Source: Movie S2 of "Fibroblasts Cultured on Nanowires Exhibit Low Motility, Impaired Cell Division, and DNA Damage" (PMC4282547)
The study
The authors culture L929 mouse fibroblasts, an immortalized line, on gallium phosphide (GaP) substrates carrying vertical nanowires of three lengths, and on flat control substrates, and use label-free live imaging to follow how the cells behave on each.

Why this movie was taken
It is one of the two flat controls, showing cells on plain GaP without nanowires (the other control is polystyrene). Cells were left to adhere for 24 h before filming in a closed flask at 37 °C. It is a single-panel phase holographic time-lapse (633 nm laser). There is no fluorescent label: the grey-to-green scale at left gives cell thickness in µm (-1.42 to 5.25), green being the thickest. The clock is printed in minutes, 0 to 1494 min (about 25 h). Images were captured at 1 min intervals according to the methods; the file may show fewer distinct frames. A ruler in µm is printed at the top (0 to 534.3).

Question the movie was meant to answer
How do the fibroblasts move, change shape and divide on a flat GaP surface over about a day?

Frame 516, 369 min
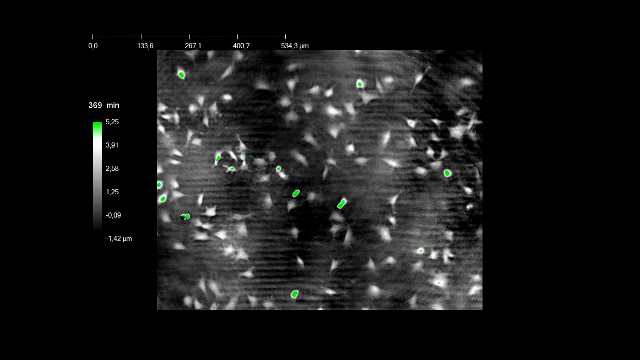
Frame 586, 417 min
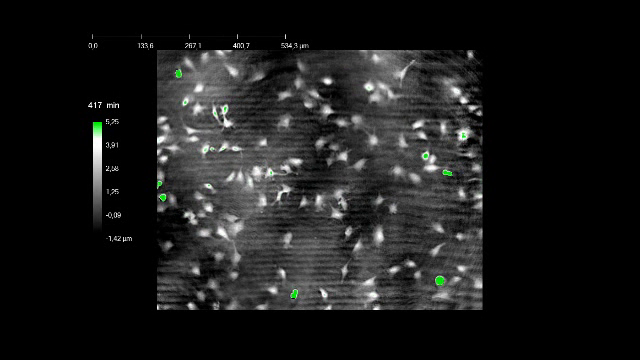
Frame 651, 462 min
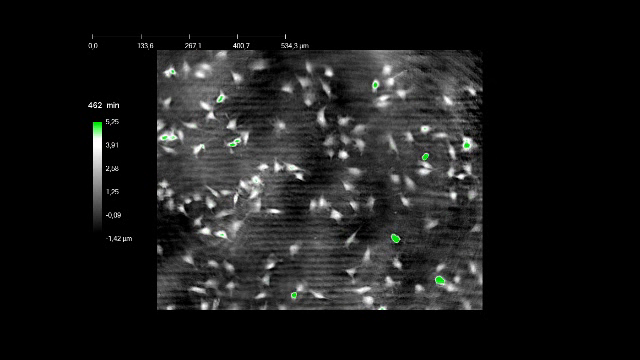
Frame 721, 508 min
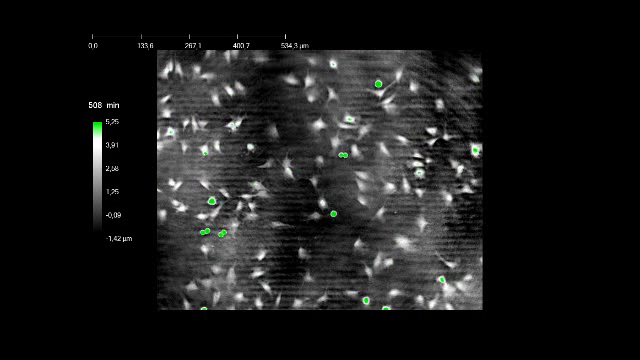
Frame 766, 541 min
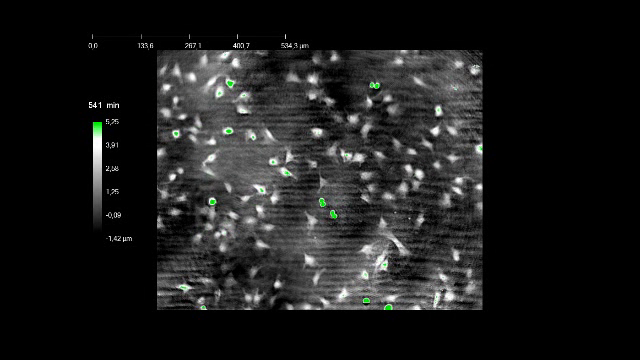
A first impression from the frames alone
Sister cells often flatten at different times after one cleavage. In the frames, one sister in several doublets drops while the other stays tall for about 10-20 min or more. Other pairs flatten together about 30 min after cleavage. Established knowledge: mitotic exit permits adhesion to rebuild. Inference: because sisters exit mitosis together, unequal inherited adhesions, retraction fibres or cortex could set the difference. It is visible only when daughters are followed as pairs.

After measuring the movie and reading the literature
Some sister cells flatten at different times
After a mouse fibroblast divides, its two daughters often settle onto the surface together, but in between a third and a half of the 31 pairs scored on flat gallium phosphide one stayed round for at least about eleven minutes after its sister had flattened.

The cause first: it is untested. The movie carries no adhesion or spindle marker and no side view, and the geometric tests it does allow found no reliable predictor of which sister flattens first.

What is seen is simple. A dividing fibroblast rounds, cleaves into two tall daughters, and each settles again. In all three named doublets one sister drops and spreads while the other stays tall: about 28 min apart right of centre, about 18 min at the bottom and about 26-32 min at lower centre, somewhat longer than the 10-20 min first given.

How common is it? By eye, 15 of 31 clean pairs from the first 12 h differed by at least 11 min and 13 flattened within 3 min of each other. An independent tall-area timing was less generous, 11 of 31, and agreed with only 8 of my 15 delayed pairs, though the two rankings correlate (0.60). So lags are real, and their share in this sample lies between about a third and a half. Clear examples recur on polystyrene and short nanowires, where the wider scale shows one sister near 6.5-7 µm and the other near 4-5 µm for the rest of an 80 min trace. Clipping and phase errors therefore cannot create the effect, though they blur single timings.

Unequal inherited adhesion predicts that the earlier sister lies where the mother had been spread. It did so in 9 of 19 delayed pairs: 3 of 12 on GaP but 6 of 7 in the other two movies. That neither supports nor excludes the idea. Neighbour contact was 10 of 19. Spindle tilt, shown by Ganguli and colleagues to leave one daughter off the substrate, gains no support here, since doublet length did not differ, but a top view tests it poorly. Full independence of sisters is not shown either: the median lag is shorter than random pairing gives (p 0.02), the mean is not (p 0.13). The plainest reading is ordinary variation in when each daughter re-attaches.

The source paper says only that daughters separate and spread again. Figures 2 and 3 plot motility and growth; an uneven pair sits unmarked in Figure 4a. Interferometry of mouse L cells already timed rounding to when the 'first daughter cell flattened out', so the behaviour is of a known kind. What is added is a rough lag distribution from one movie.

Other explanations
(a) Inherited one-sided maternal adhesions or retraction fibres (first reader): mother's footprint lay toward the earlier sister in 9 of 19 delayed pairs, sign p 1.0. Split by movie it was 3 of 12 on GaP (against) and 6 of 7 on polystyrene and short nanowires (for); neither subset is decisive. Directions were assigned by eye, fibres are unresolved and there was no positive control. About 25%.
(b) Neighbour contact: 10 of 19, p 1.0. About 10%.
(c) Unequal daughters: earlier sister larger in 12 of 19, sign p 0.36, Wilcoxon 0.08; neck cut unreliable when clipped. About 15%.
(d) Larger mothers or crowding: mother tall area 49 against 39.5 px, p 0.03, one of four uncorrected tests; delayed pairs tend to come later in the movie, p 0.09. Weak leads.
(e) Clipping, flicker or phase errors: rejected as general cause by largely unclipped S1 and S3 heights; under 5% for existence. They do blur individual timings, as the 8-of-15 agreement shows.

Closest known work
PMC4274116 (opened by keyword passages), nearest: live cell interferometry of mouse L-cell fibroblasts. Same: label-free phase imaging, average 26 min rounded after division, and a plotted time to when the 'first daughter cell flattened out', which presupposes unequal flattening. Differs: about mass partitioning; no sister-lag distribution in the passages read. Left as new: only a rough lag distribution for 31 pairs.
PMC7614879 (opened): Ganguli et al. 2023. Same: sisters respread at different rates, explained by spindle tilt and severed retraction fibres. Differs: MCF10A; control area ratio under 2 in 97.5%, asymmetric in 37% with RasV12.
PMC4323648 (opened by keyword): integrin-linked kinase and spindle angle; no flattening times in the passages read.
PMC4949487 (abstract only): focal adhesions and spindle tilt.

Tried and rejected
Automatic peak tracking (median lag 11.5 min over 86 pairs) lost sisters on clipped plateaus and was dropped. Tall-area timing only partly supports the eye scores: 11/31 against 15/31. Mother-footprint, neighbour, daughter-area and doublet-length tests found no reliable predictor. My first geometry set of 20 wrongly included the nearly synchronous pair (296,264); removed, n is 19 and no conclusion changes. Lag did not follow the earlier sister's time (Spearman -0.24, p 0.20). Not run: blinded rescoring, second-half pairs, long-nanowire movies.

